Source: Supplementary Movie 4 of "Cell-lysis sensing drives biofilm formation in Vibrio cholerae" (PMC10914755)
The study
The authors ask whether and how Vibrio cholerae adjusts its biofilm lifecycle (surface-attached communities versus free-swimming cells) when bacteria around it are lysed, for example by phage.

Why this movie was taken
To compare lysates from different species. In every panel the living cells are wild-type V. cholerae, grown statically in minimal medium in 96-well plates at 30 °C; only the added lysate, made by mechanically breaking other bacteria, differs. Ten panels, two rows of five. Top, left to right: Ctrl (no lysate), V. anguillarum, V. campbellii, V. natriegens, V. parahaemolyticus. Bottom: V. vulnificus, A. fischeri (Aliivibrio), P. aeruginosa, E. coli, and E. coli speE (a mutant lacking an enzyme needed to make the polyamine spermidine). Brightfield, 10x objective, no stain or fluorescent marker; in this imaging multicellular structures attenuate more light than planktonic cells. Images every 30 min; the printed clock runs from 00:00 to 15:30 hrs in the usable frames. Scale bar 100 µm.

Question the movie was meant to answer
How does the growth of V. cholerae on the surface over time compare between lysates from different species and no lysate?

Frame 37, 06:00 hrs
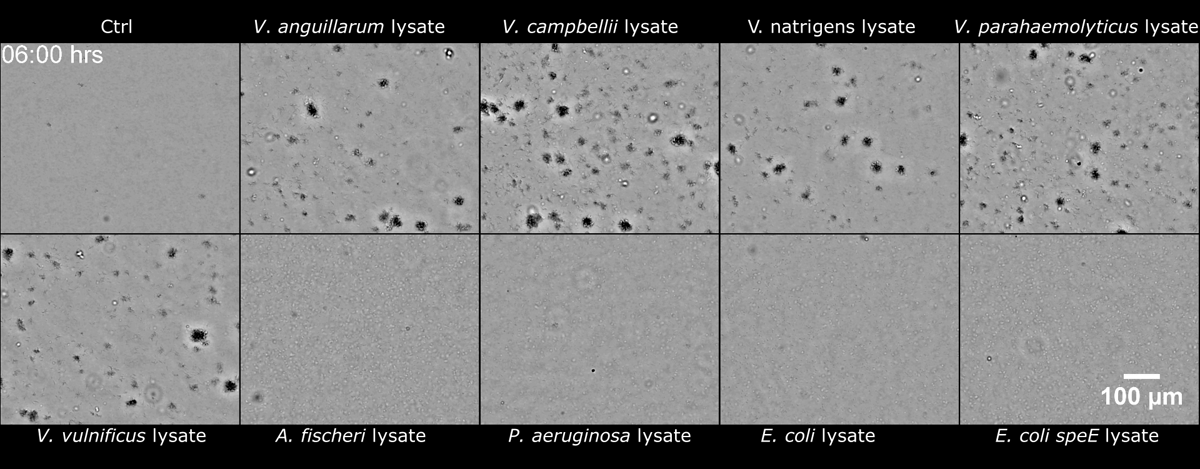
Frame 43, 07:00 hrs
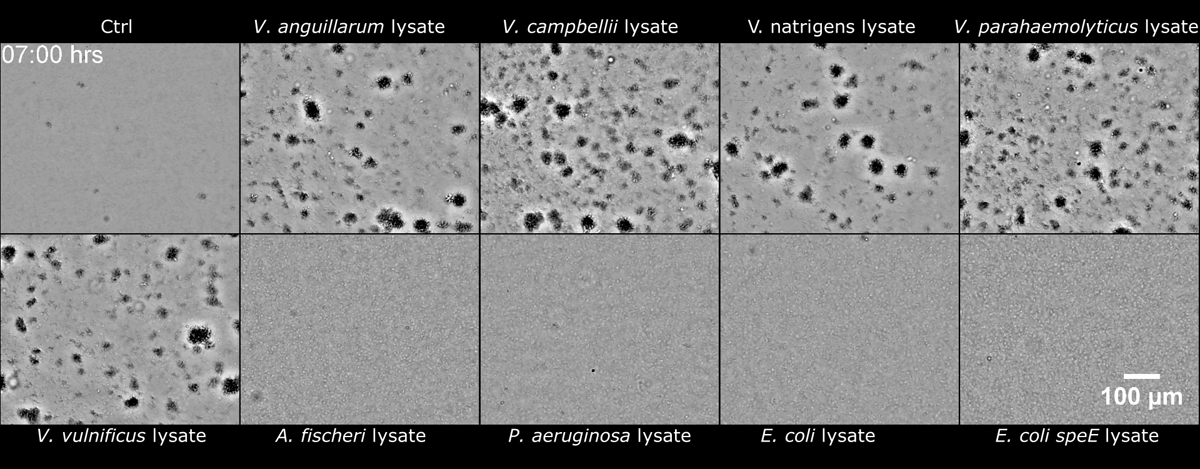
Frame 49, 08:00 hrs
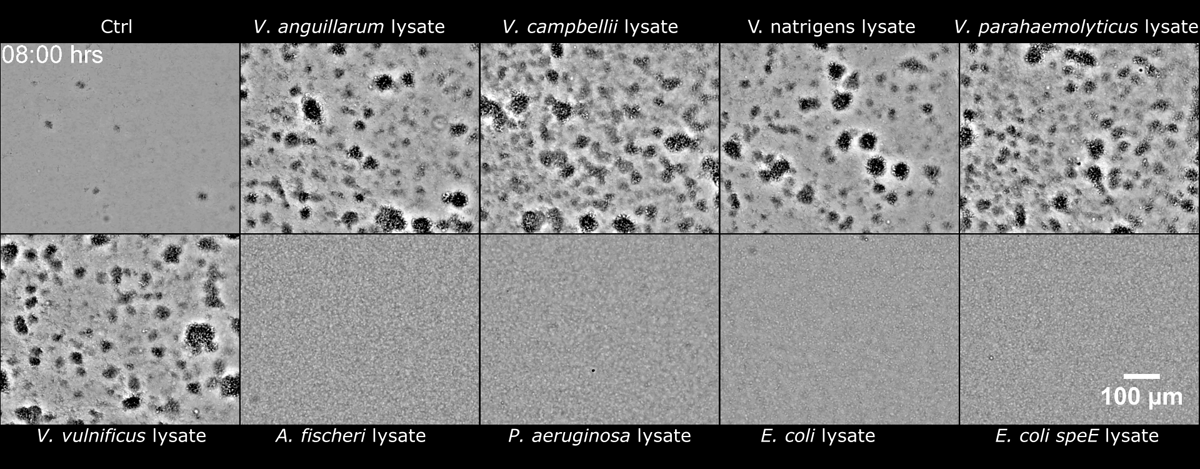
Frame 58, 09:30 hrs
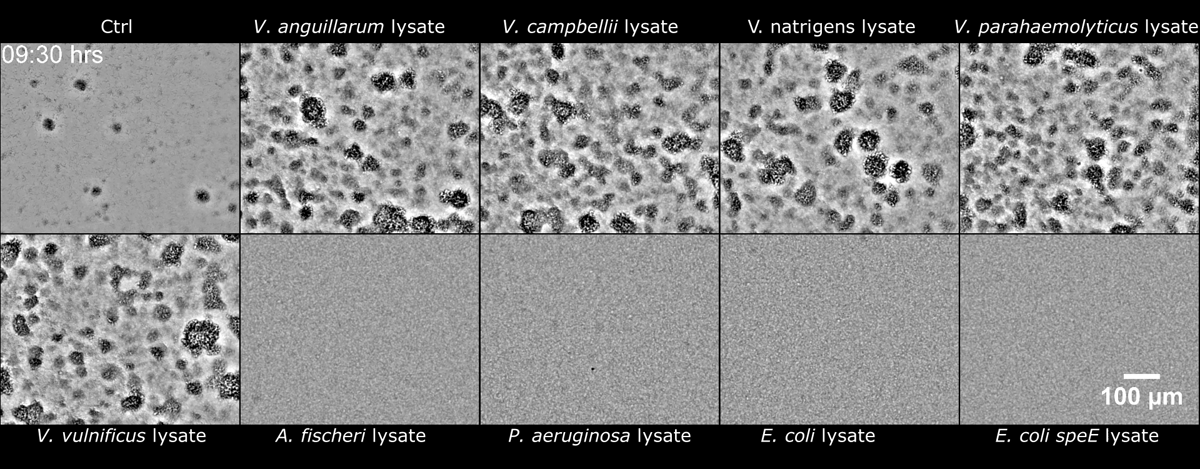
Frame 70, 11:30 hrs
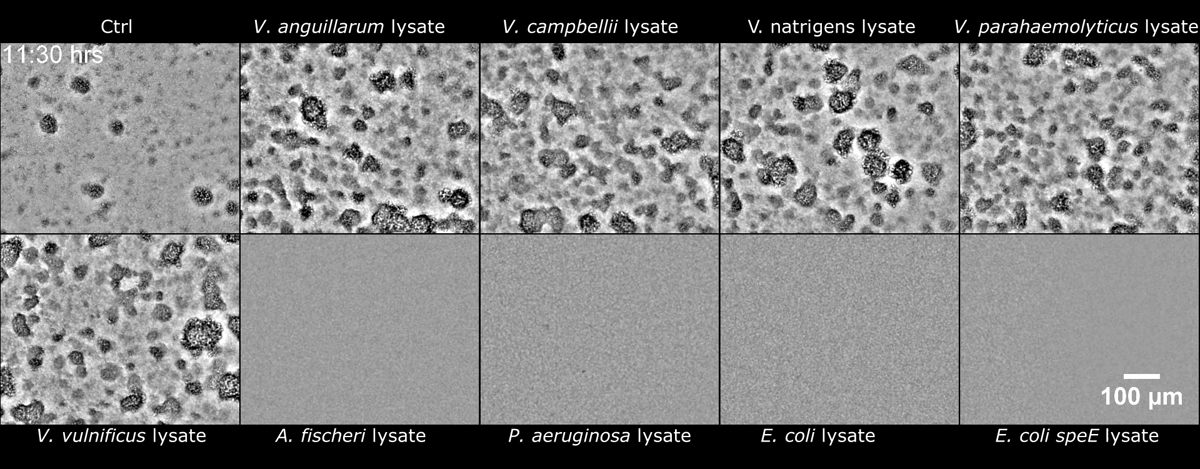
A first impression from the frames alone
Non-Vibrio lysates give less biofilm than no lysate at all. Seen: the control builds fixed microcolonies that grow from about 06:00, peak near 11:30 and fade. The four non-Vibrio panels never show a comparable cluster, only fine grain. A missing activating cue would predict control-like biofilm, so these lysates seem to push cells away from surface life. E. coli and speE look alike, so spermidine cannot be the only repressor. Inference: lysate nutrients may bring the culture to high density early, so HapR shuts matrix genes before microcolonies form, or another shared lysate component represses attachment. If so, Vibrio lysates must override a default 'do not settle' effect of lysate.

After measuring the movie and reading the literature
Foreign bacterial lysates stop cholera bacteria building biofilm
Cholera bacteria given the broken-up contents of three bacterial species outside the genus Vibrio build almost no surface clusters, fewer even than bacteria given nothing, as the source paper already states and plots.

The observation is real and already published. In one field per condition, 4 of 4 non-Vibrio lysate panels (A. fischeri, P. aeruginosa, E. coli, E. coli speE) form no measurable cluster: at most 0.10% of the field against 9.11% in the control, and zero at stricter cut-offs that still find 4.8-6.2% in the control. At the loosest cut-off grain is counted and the gap narrows (13.87% against up to 1.86%). Five of five Vibrio lysates give 28-30%. Control clusters grow from about 7-8 h, rather later than the reader said, peak at 11.5 h and fade.

The paper states that such lysates "repressed V. cholerae biofilm formation altogether", citing this movie. Fig. 4B shows about 0.1 of control, Supplementary Fig. 7 about 0.07 for speE, and the text concludes that an unknown signal other than spermidine is sensed.

What remains is the reader's mechanism, and it is untested. No OD, CFU, hapR, luxO or reporter data exist for these lysates, and none can be obtained from the movies. A proxy can be measured: fine changing texture, which I take to be swimming cells. It appears at 5.5-7.5 h in 12 of 12 lysate panels across movies 2 and 4, and at 10.5 and 11.0 h in 2 of 2 untreated panels. So lysate probably speeds growth, and the non-Vibrio cultures are not dead. In crowded Vibrio panels little background is left to measure.

Early growth alone is a poor explanation. V. cholerae lysate lacking norspermidine also gives early texture, at 5.5 h, yet biomass peaks near the untreated level in replicates (Fig. 2B), and vpsL reporter output in that lysate looks about untreated (Supplementary Fig. 4). This also argues against a strong default repression that Vibrio lysates must override. Evidence the other way: the single movie field with that lysate is weaker than untreated, 2.52% against 11.34%. A generic contribution is therefore open, and donor lysates may differ in nutrients.

Spermidine can repress biofilm and AI-2 can in certain mutants; neither has been tested as the active component here, beyond speE ruling out spermidine as the only E. coli repressor. A later study reports the opposite: E. coli and P. aeruginosa lysates induce V. cholerae biofilm under flow within 3 h, through peptidoglycan. The difference suggests dependence on conditions, which is inference.

Verdict: observation confirmed; active repression and "not spermidine alone" supported; density and default-override untested and partly contradicted. The finding is in the source paper, so interest is low. Limits: one field per condition, normalised contrast, possible focus change in one panel, no view of walls or air interface.

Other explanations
1. Nutrients bring early density and HapR shutdown (first reader): 25% as main cause, 60% as contributor. For: early grain in 12 of 12 lysate panels; weak nspC field. Against: Fig. 2B and Supplementary Fig. 4. Nutrient content may differ between donors. Untested.
2. Autoinducer such as AI-2 in the lysate: 15-20%. For: AI-2 represses in certain receptor mutants in this assay. Against: pelleted, resuspended cells should carry little secreted AI-2 (inference). Untested.
3. Spermidine alone: under 10% for E. coli, since speE represses equally. Open for A. fischeri and P. aeruginosa, and it may act redundantly in wild-type E. coli.
4. Toxicity or no growth: under 5%; grain rises early in 4 of 4.
5. Focus, segmentation or display artefact, or clusters outside the field: about 5%. Zero at two strict cut-offs and replicated in the paper; walls and air interface not imaged.
6. All lysate represses by default and Vibrio lysate overrides it: 15%. The nspC lysate gives about control biomass in replicates, against a strong default; the weak movie field is for it.
Rivals 1, 2 and 6 overlap with the best reading, so the figures do not sum to 100.

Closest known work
PMC10914755 (source, opened): nearest. Same finding, same movie, quantified, same speE inference. Left over: only the early grain and the untested density idea; even the earlier cycle with nspC lysate is plotted in Fig. 2B.
PMC8079147 (opened by passages): 100 uM spermidine strongly reduces V. cholerae biofilm and advances dispersal via MbaA; pure polyamine, not lysate.
PMC6872173 (opened by passages): AI-2 can repress biofilm; authors propose that a non-kin majority favours leaving; no lysate.
PMC11726461 (opened): opposite sign. E. coli and P. aeruginosa lysates (10^10 cells per ml) induce 3D biofilm within 3 h in a flow system; peptidoglycan identified as signal. Lysate there also slightly raised growth rate. Medium, flow, dose and time differ.
PMC4348357 (search abstract only): kin lysis sensing in P. aeruginosa.

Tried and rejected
Threshold dependence: gap holds at 5, 8, 12, 16, narrower at 5. Duplicate frames: sampled once per time point. Persistent debris: baseline subtracted. view_frames with gain 2 saturated and was useless; redone. No growth: against it, early grain at every cut-off. Strong universal lysate repression: weakened, not excluded. Eight literature searches found no paper identifying the repressor.

